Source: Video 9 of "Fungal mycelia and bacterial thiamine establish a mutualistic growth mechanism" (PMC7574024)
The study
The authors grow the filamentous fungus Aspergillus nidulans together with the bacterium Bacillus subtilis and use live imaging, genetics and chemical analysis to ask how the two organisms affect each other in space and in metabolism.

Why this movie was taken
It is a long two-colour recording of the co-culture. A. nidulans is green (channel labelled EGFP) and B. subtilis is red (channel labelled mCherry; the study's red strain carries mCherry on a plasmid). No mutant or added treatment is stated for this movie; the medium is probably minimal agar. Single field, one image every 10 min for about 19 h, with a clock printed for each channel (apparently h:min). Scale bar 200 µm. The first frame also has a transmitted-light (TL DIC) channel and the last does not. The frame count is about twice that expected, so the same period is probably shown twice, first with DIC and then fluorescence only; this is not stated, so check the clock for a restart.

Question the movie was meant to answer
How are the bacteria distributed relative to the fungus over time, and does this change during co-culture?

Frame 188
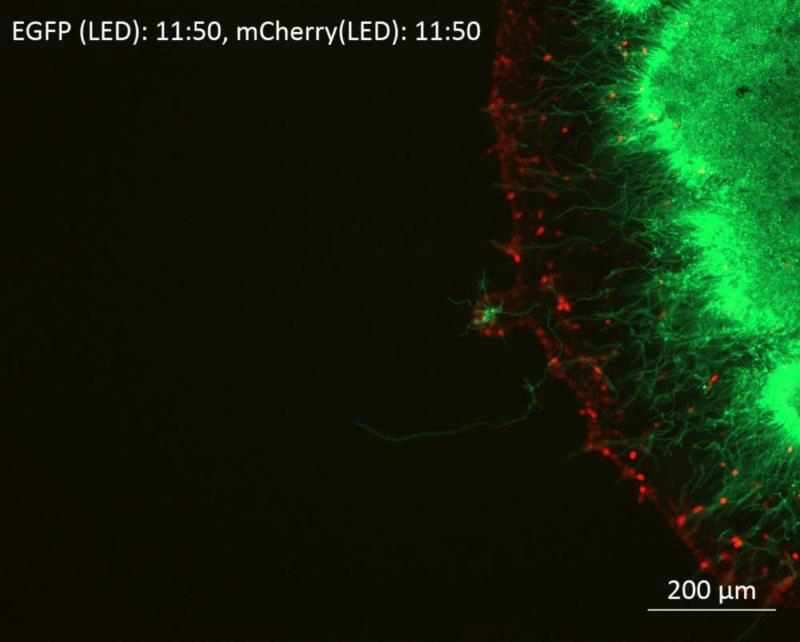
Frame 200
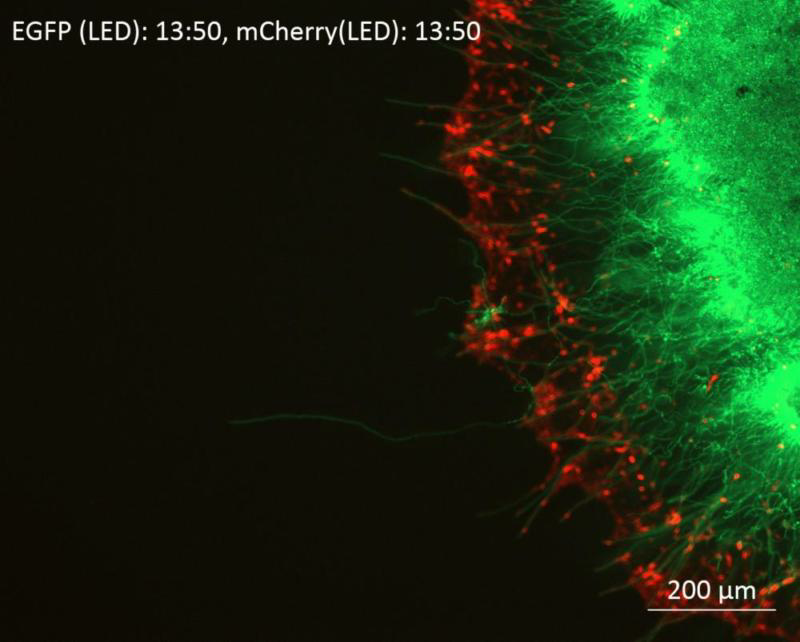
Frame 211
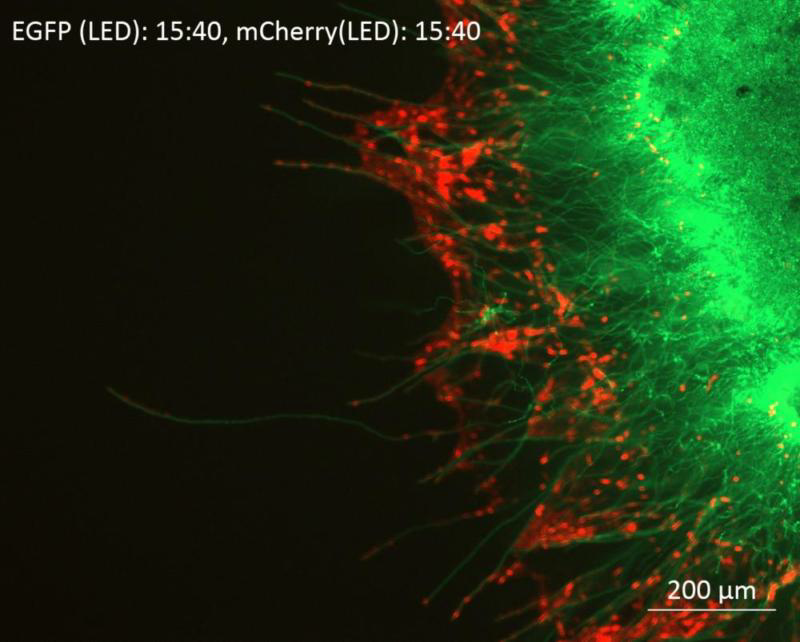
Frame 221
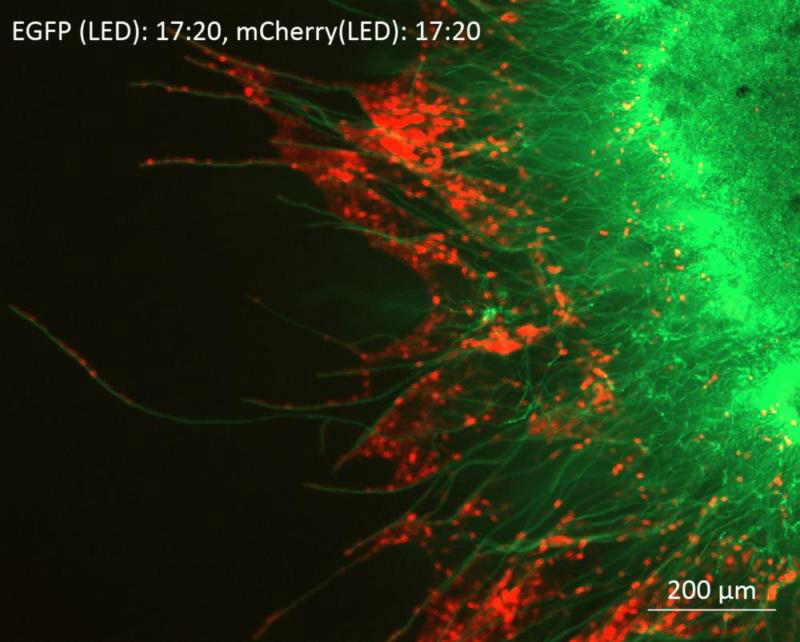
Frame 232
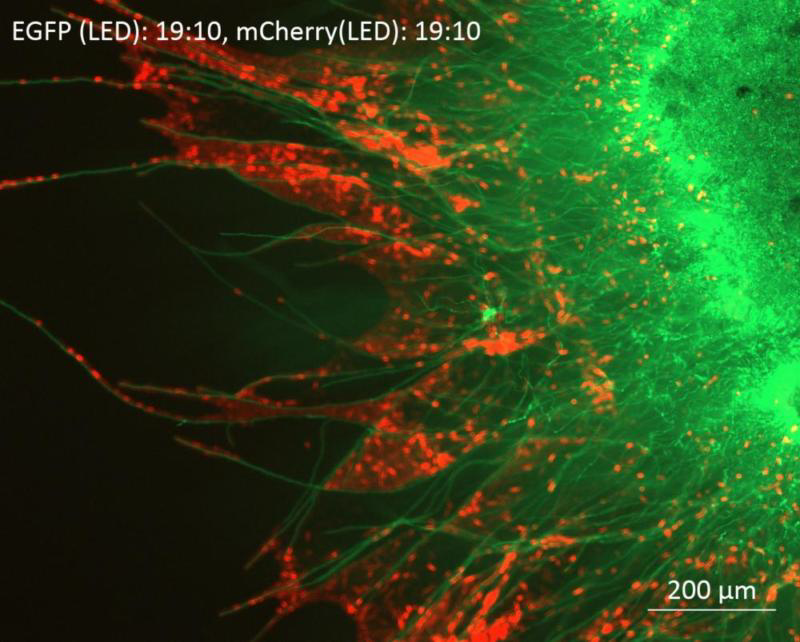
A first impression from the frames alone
A bacterial sheet snaps into the gap between converging hyphae while the neighbouring lobe loses area. Frames: the neighbouring lobe enlarges until about 18:10 and is smaller by 18:40. A faint mCherry sheet is present in the gap at 18:50, having been absent one interval earlier, and fills the gap by 19:00. Established: liquid wicks into narrowing gaps between wettable fibres. Inference: meeting hyphae act as a capillary switch that moves liquid and bacteria together, so fungal branching and convergence, rather than bacterial chemotaxis alone, would decide where populations go. The usual fungal-highway picture is of cells swimming along a single hypha. Here a population seems to be moved sideways between hyphae.

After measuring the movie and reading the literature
Bacterial pool spills between hyphae in one step
Twice in one recording, bacteria pooled between fungal threads moved into a neighbouring empty gap within 10 to 30 minutes while the pool beside it dimmed by a similar amount; whether liquid carried them or they swam was not tested.

No test in these files shows that liquid moved: there are no beads, dye or fast frames, and the non-flagellated movie keeps its cells in clumps. What follows is about where bacteria went.

Between 18:40 and 19:10, bacteria held in a triangular pool between Aspergillus hyphae filled a neighbouring gap about 240 um long. Gap signal was flat through frame 229, then rose 24 -> 42 -> 61 -> 65. Over three intervals the gap gained 162,000 brightness units and the adjoining upper half of the pool lost 158,000. The match survives five ROI sizes, and no earlier interval in the same regions resembles it. A second event at frames 212-213 moved 227,000 units out of one pool and 206,000 into the compartment across a hypha in one interval. That is two events in one movie; none of four other movies shows an equivalent step.

Several measurements limit the claim. The pool did not shrink before the gap filled; its area was flat and its brightness rising. The bounding hyphae did not converge; the neck was 7-8 px wide throughout. A capillary switch closed by meeting hyphae is therefore not shown here. A field-wide tile scan found that 18 of 58 newly filled tiles had a comparable loss beside them and 40 did not. Paired loss is thus not rare, and most advance of the front does not show it. The whole neighbourhood also kept growing, so the near-perfect balance is partly fortuitous.

I favour overfilling of a pinned liquid pool, or opening of a wetted path near a fork that closed at frame 228, at about 60%. Filling began at the narrow neck, which capillarity predicts, but fast swimmers entering a newly wet gap would look the same at ten-minute sampling.

Video 10 supports the geometry only: sheets with concave edges, and a bridge as a side branch nearly reaches its neighbour, with gradual filling. The paper shows such webs in Fig 2E and Fig S4C, passive-looking movement of non-flagellated cells along a hypha in Fig S3C, and non-flagellated cells in pockets in Fig S4A. It does not describe spills.

The nearest paper, PMC13637486, already reports bacteria confined to liquid patches on hyphal networks, pulsing films and patch fusion. What remains is a small new case: adjacent emptying and filling on agar. Fast imaging with dye and inert beads, using motile and non-flagellated cells, would decide between liquid transfer and swimming.

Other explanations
1. Active swimming into a gap already wet or newly wetted from elsewhere (about 28%). For: the paper gives about 30 um/s, so 240 um takes seconds; neck-first filling; neighbour loss follows automatically. Against: the gap stayed empty for hours beside a dense motile pool. It can combine with the leading reading.
2. Slight displacement of hyphae or pool out of plane (about 5%). Against: measured neck constant within about 1 px; depth is not seen.
3. Condensation or evaporation changing the film (about 5%). Cannot be excluded; the two events are 17 frames apart and local.
4. Growth in place (<1%). Against: gap signal doubles in 10 min. 
5. Focus, exposure or splice artefact (<2%). Against: fixed hyphae, background 17.2 -> 18.4, both passes agree.

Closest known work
NEAREST: PMC13637486 (opened by passages): Pythium hyphae and Pseudomonas putida in an air-filled channel; bacteria sit in liquid patches, some delimited by hyphal structures; pulsing films move bacteria rapidly; bacteria promote patch fusion. Same: liquid patches on a hyphal network gate where bacteria go. Left as new: in 2 events on agar, B. subtilis with A. nidulans, one inter-hyphal pool dims while the adjacent one fills; I did not see that balance in the passages read.
PMC5780524 (passages): Serratia swims in liquid layers along Mucor hyphae; no pool-to-pool spill seen.
PMC9476585 (passages): printed menisci; thick films carry non-motile cells by hydraulic flow; no hyphae.
PMC6491038 and PMC11130161: abstracts only; capillary swarm spreading, and B. subtilis evolving more surfactin with A. niger.

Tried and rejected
Lobe shrinking before filling: rejected. Meeting hyphae as trigger of event 1: not supported. Paired loss as a rare signature: rejected, 18 of 58 filled tiles show it. Spills as the general way the front advances: not supported, 40 of 58 lack it. Automatic fill/drain scans: many drains in crowded regions from moving bright patches, so not used as counts. Video 10 as a repeat of the abrupt step: rejected, 0 jumps; its bridge is clear by eye but small in the profile, 0 -> 3.2 and 0 -> 4.7.

